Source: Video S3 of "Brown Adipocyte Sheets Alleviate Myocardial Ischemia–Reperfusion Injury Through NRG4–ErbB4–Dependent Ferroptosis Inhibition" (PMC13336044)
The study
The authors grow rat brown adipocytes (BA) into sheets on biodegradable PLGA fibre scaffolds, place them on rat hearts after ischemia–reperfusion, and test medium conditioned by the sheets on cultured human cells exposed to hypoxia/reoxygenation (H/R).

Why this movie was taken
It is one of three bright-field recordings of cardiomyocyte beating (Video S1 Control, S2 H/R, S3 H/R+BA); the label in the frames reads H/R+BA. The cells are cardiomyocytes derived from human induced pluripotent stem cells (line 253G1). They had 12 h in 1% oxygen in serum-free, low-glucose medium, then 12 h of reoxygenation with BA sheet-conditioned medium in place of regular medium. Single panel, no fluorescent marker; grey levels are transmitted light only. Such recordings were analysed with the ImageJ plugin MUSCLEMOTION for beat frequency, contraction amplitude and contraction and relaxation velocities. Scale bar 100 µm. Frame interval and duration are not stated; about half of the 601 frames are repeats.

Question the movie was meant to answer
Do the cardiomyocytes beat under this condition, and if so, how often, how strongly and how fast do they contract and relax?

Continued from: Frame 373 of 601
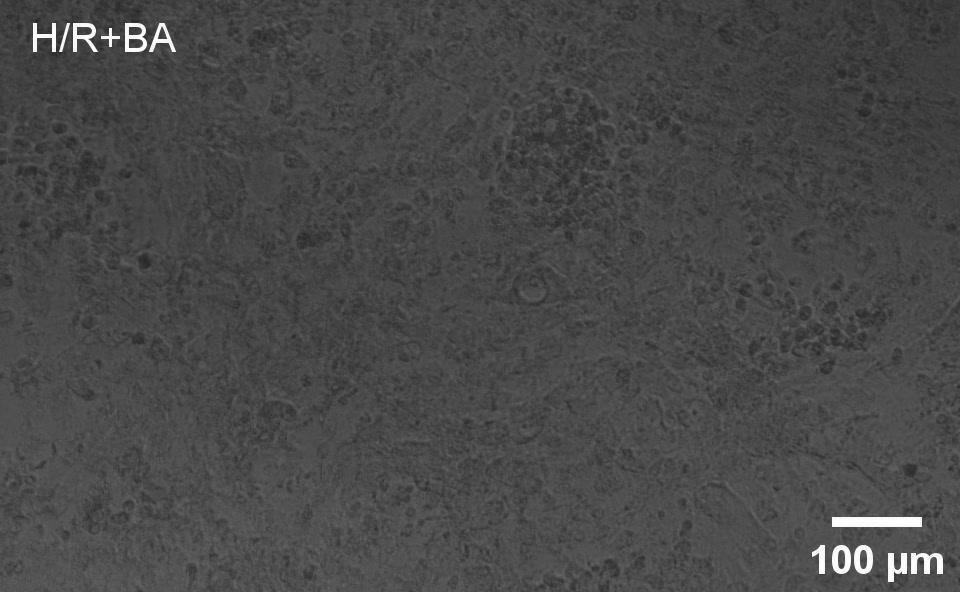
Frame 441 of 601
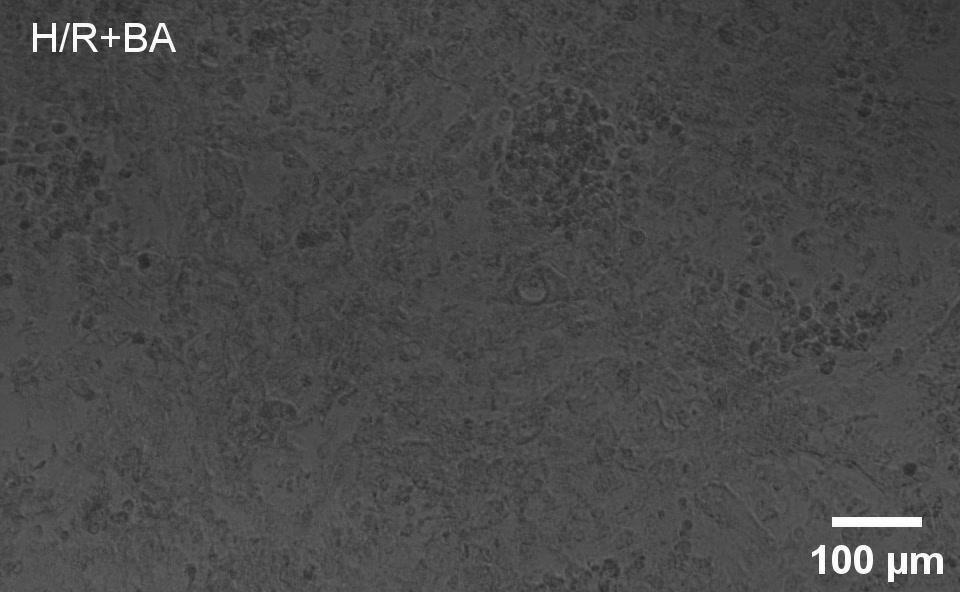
The cardiomyocyte layer rests for about 65 frames and then begins a fifth contraction at about frames 434–438. By frame 441 the ribbed cells have moved the patch border roughly 2 µm, the isolated dark cell has moved about 1.3 µm toward the right-hand cluster, and the cells between that cluster and the large central cell about 0.9 µm.

Five onsets now give four intervals of about 105–110 frames, a variation of only a few percent. Such regularity fits one dominant pacemaker region capturing the layer through gap junctions; competing or failing pacemakers, or beats that intermittently fail to conduct, would usually make the intervals irregular. Rest takes more than half of each cycle, leaving ample time for calcium removal before the next beat. The true rate still needs the time per frame.

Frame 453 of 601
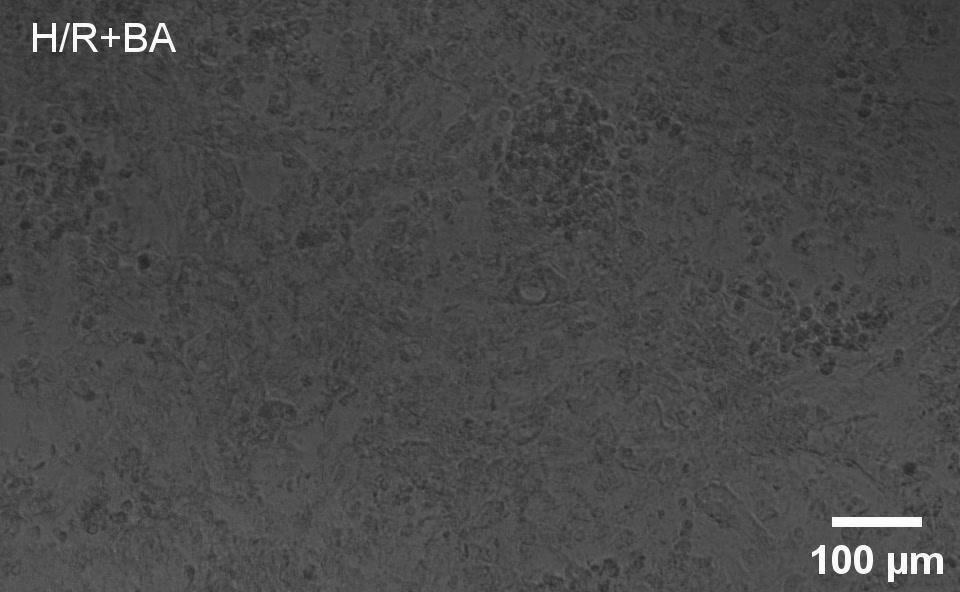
The cardiomyocyte layer completes its fifth contraction, with shortening rising throughout these twelve frames to a peak at about frame 453. The isolated dark cell and the right-hand rounded-cell cluster come together by about 2 µm, and the thin strand between them is carried along, so the tissue in this area shortens by a few percent.

The amplitude matches the four earlier beats within about 5% at the ribbed cells, and there is no alternation of strong and weak beats. Alternans can appear when calcium cannot be returned to the sarcoplasmic reticulum in time, so its absence suggests that calcium cycling keeps pace at this rate. It does not test a faster rate, where injured cells might fail. Equal amplitude also gives no sign that excitable tissue is being lost or recruited from beat to beat.

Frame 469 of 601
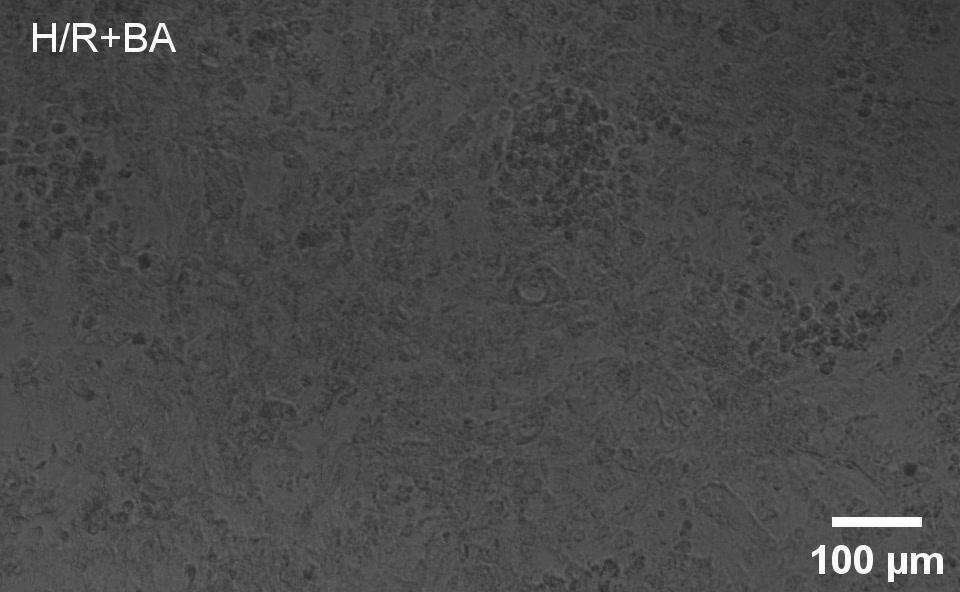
The cardiomyocyte layer relaxes from its fifth contraction. Half of the movement is lost by about frame 465, and by frame 469 roughly a third remains. The large central cell and the lower edge of the rounded-cell cluster separate again by nearly 1 µm, and the isolated dark cell backs away from the right-hand cluster.

Relaxation follows the same course as in the earlier beats, so cross-bridges again detach without a growing delay. The ribbed cells keep some displacement longest, about 1 µm at the end, although they shortened first. A longer twitch in those cells, slower calcium removal, or the stretched tissue beside them recoiling slowly could explain this; the movie cannot choose between these. Because all areas are returning, no part of the moving layer is held in sustained tension by this beat.

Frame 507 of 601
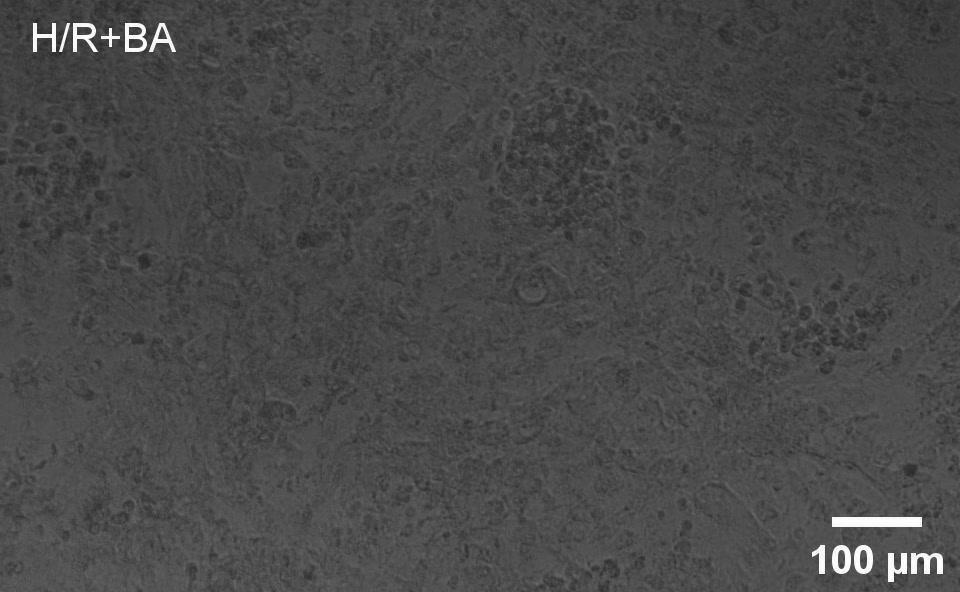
The cardiomyocyte layer finishes its fifth relaxation by about frames 475–480 and then rests to frame 507. Landmarks across the layer settle at their earlier resting positions, apart from a shift of about 0.2–0.3 µm shared by the whole field, which is drift and not shortening.

The dark rounded cell and the dark clump, nearly 190 µm apart, show why the beats are easy to miss. In the completed beats they approached by only about 0.3 µm at peak, less than 0.2% of their separation, while the ribbed cells and patch border between them moved ten times as far. Local shortening was balanced by stretching of the neighbouring tissue, so the ends stayed nearly fixed. This is what a layer held by the dish and by its neighbours should do: its cells do work on one another with little change in overall length. The pause itself is diastole between regular beats.

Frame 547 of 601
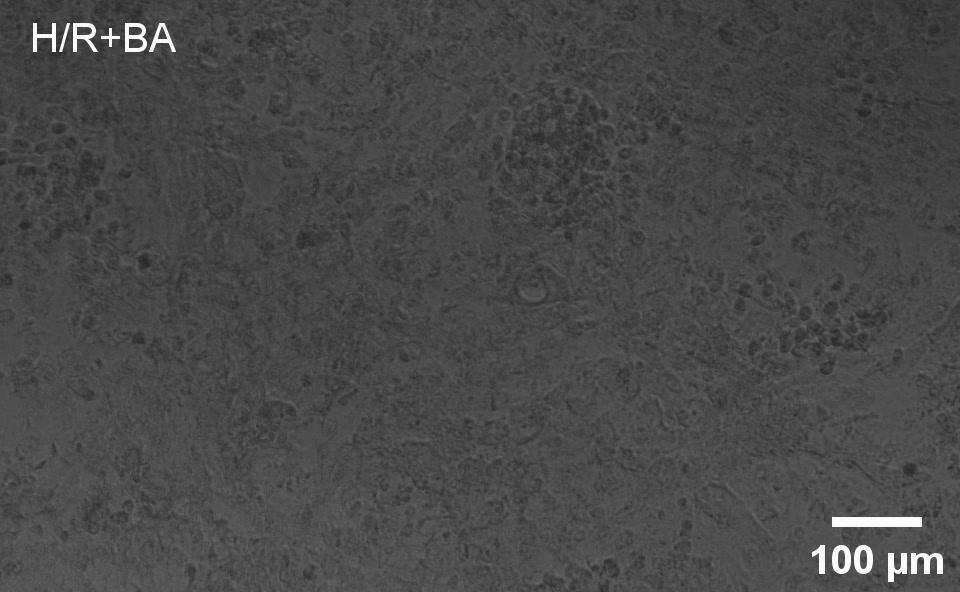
The cardiomyocyte layer rests until about frame 540 and then begins a sixth contraction. By frame 547 the ribbed cells have pulled the border of the cell-poor patch about 2 µm from its resting position, the isolated dark cell has moved about 1.3 µm, and the dark clump has barely moved.

The onset comes about 105 frames after the fifth, so the pacemaking interval still holds. The pull on the patch shows how force travels: the ribbed muscle on one side shortens, the smooth patch and the tissue beyond it lengthen slightly, and the clump farther away is nearly still. A patch containing few or no myocytes would add compliance in series with the muscle, letting the fibres shorten locally while passing less force onward. Whether it marks lost myocytes or non-muscle cells is a guess without a marker.

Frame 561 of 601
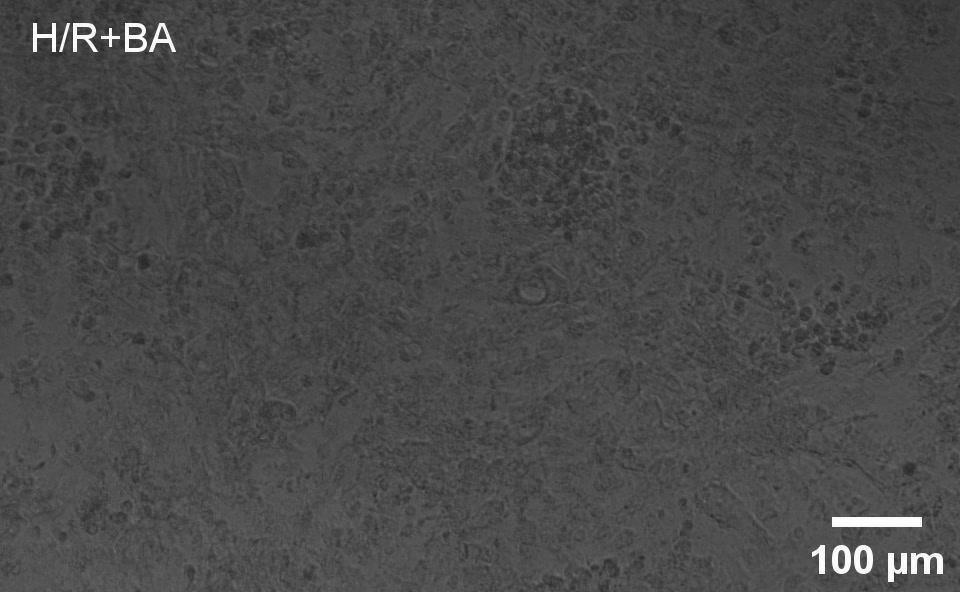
The cardiomyocyte layer completes its sixth contraction, with shortening peaking at about frames 559–561. The ribbed cells reach about 2.8 µm and the cells between the large central cell and the right-hand cluster about 2 µm, as in the previous beats. The large central cell again lies about 0.7 µm toward the rounded-cell cluster above it, whose lower edge approaches.

Contractile cells are thus plentiful enough to move most of the layer: about three-quarters of the areas that could be followed shift by more than 0.5 µm at peak. Some of that area must be passive tissue carried by active neighbours, because shortening and stretching alternate from place to place. Non-muscle cells could remain among them, and a cardiac marker would be needed to tell a carried cell from a contracting one. The synchrony shows that, whatever the composition, excitation and force still cross the field.

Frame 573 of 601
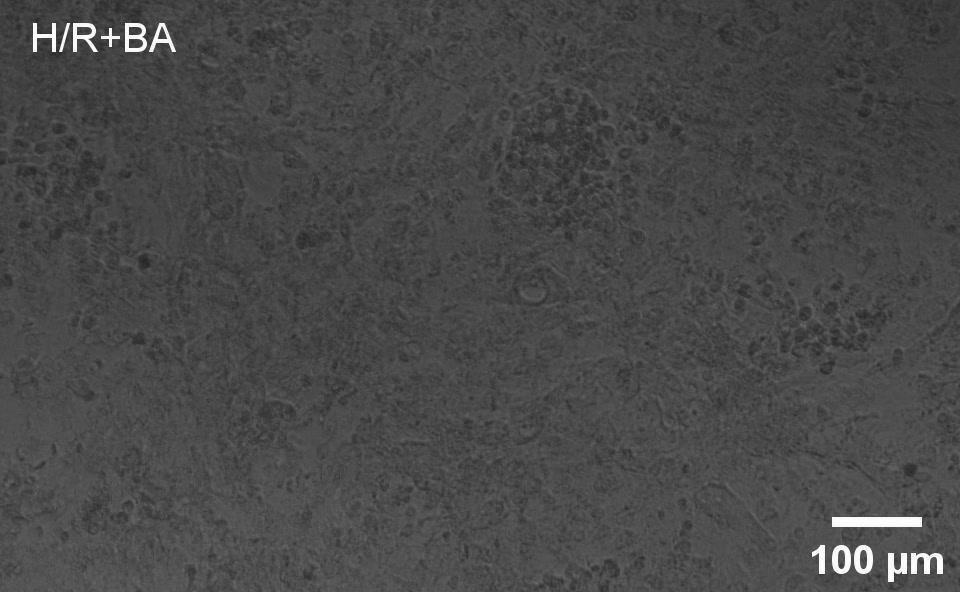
The cardiomyocyte layer relaxes from its sixth contraction and is past the halfway point by frame 573. The ribbed cells have released more than half of their displacement, with a little over 1 µm left, and the isolated dark cell has drawn back from the right-hand cluster to well under half of its peak shift. The large central cell and the cluster above it separate again.

The recoil starts almost as soon as peak shortening is reached; the layer does not hold a long plateau. Calcium is probably falling and cross-bridges detaching across the field at nearly the same time, after which elastic adhesions and stretched neighbours restore the shape. The timing matches the earlier beats closely, so relaxation has neither slowed nor quickened over the six cycles. Only the mechanical phase is visible, so its calcium and ATP dependence remains inferred.

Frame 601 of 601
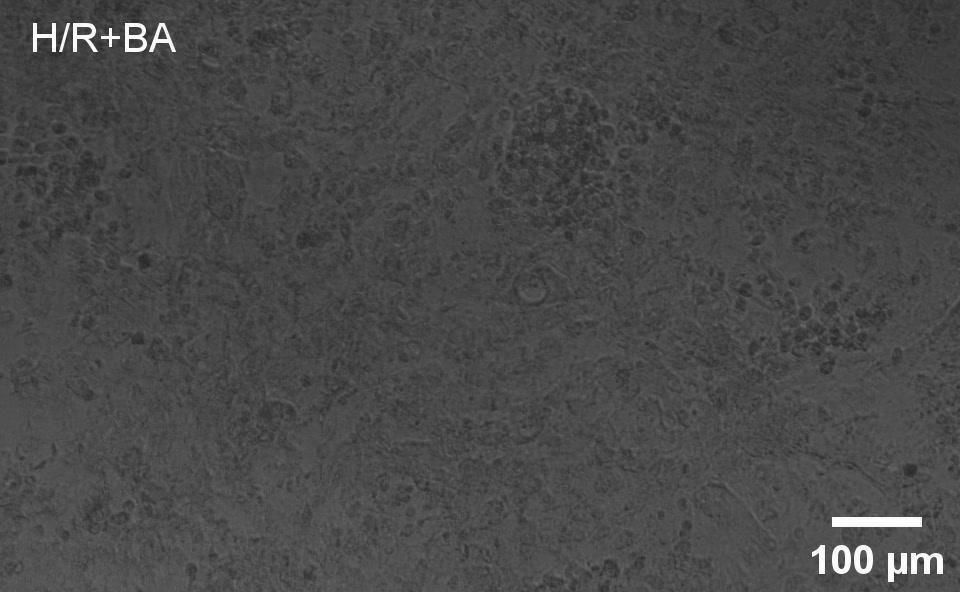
The cardiomyocyte layer completes its sixth relaxation by about frame 580 and ends the recording at rest, in the middle of a normal pause. The dark clump, patch border and rounded-cell clusters lie where they rested at the start, apart from a few tenths of a micrometre of field-wide drift.

Six spontaneous beats have passed, with a mean interval of about 107 frames and a spread of only about 2%. Each involves most of the layer, peaks at nearly the same amplitude, contracts faster than it relaxes and returns to the resting shape, so there is no progressive contracture or obvious cell loss. Individual cells move by no more than about 3 µm in most places because the layer is held by the dish and its neighbours; this makes beats easy to overlook by eye, while force may be considerable. The layer therefore beats after H/R with conditioned medium. Attributing that to the medium needs the H/R comparison and replicate fields.

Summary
The hiPSC-derived cardiomyocyte layer beats spontaneously and regularly after H/R with conditioned medium. Six contractions peak at about frames 23, 133, 241, 347, 453 and 559, on average 107 frames apart (SD 2). In each, most of the layer shifts: the median is about 0.9 µm, with about 3 µm at ribbed cells beside a smooth patch and more in a few places. Local shortening of roughly 4% is balanced by stretching of neighbouring tissue, so distant landmarks barely approach. The ribbed cells lead by two or three frames. Contraction takes about 12 frames (10–90%), relaxation about 20, and the layer then rests for about 60 frames at its original shape. This fits pacemaking, gap-junction spread, calcium release and cross-bridge pull, followed by calcium removal, although only movement is recorded. No alternating amplitude, contracture or obvious cell loss appears. Because the dish and neighbours restrain shortening, beats are easy to overlook by eye.

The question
Yes, the cardiomyocytes beat. Six beats occur in 601 frames, against seven in the Control video (interval about 86 frames) and five in the H/R video (about 136 frames, varying from 124 to 144). Median displacement at peak is about 0.9 µm here, 1.25 µm in Control and 0.3 µm in H/R. About 75%, 88% and 25% of tracked areas, respectively, move more than 0.5 µm; in H/R, movement is concentrated in one part of the field. Median peak speeds are about 0.12 µm per frame for contraction and 0.09 for relaxation here, and 0.19 and 0.13 in Control. In these three fields, H/R+BA therefore lies between H/R and Control in rate, strength and extent, and closer to Control in extent. Rate and speed comparisons assume equal frame timing; real rates per minute need the frame interval. One field per condition cannot prove a benefit: reoxygenation alone restored beating after acute hypoxia in another hiPSC-cardiomyocyte study (PMC9792238). Replicates and baseline recordings of the same fields are needed.

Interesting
1. Clusters of rounded cells, about 10–15 µm across, ride with each beat but move little: about 0.25 µm in the middle of the largest cluster and nearly 1 µm in two others. They may be dying myocytes or living aggregates. I am sure they stay attached, unsure what they are. Annexin V/propidium iodide with troponin T staining, and imaging before hypoxia, would help decide.

2. The ribbed cells start to shorten before the rest in the averaged beats, and Control shows no comparable regional lead. They could lie near the pacemaker, or couple excitation to movement faster. The lead is clear, its cause a guess: in another hiPSC-cardiomyocyte sheet, contraction began at several sites while excitation crossed in one direction (PMC7511828). Voltage and calcium imaging with motion tracking would separate these.

3. The smooth cell-poor patch and the tissue beyond it are stretched when the ribbed cells shorten. They may contain few myocytes and act as a soft link that absorbs force. Troponin T, vimentin and connexin 43 staining with traction-force mapping could test this.

4. The large central cell, with a round body about 35 µm across inside a wider border, shifts about 0.7 µm per beat, probably carried by neighbours. It could be vacuolated, one cell engulfed by another, or a rounded cell on a spread one; my confidence in each is low. Confocal stacks with membrane and nuclear dyes would help.

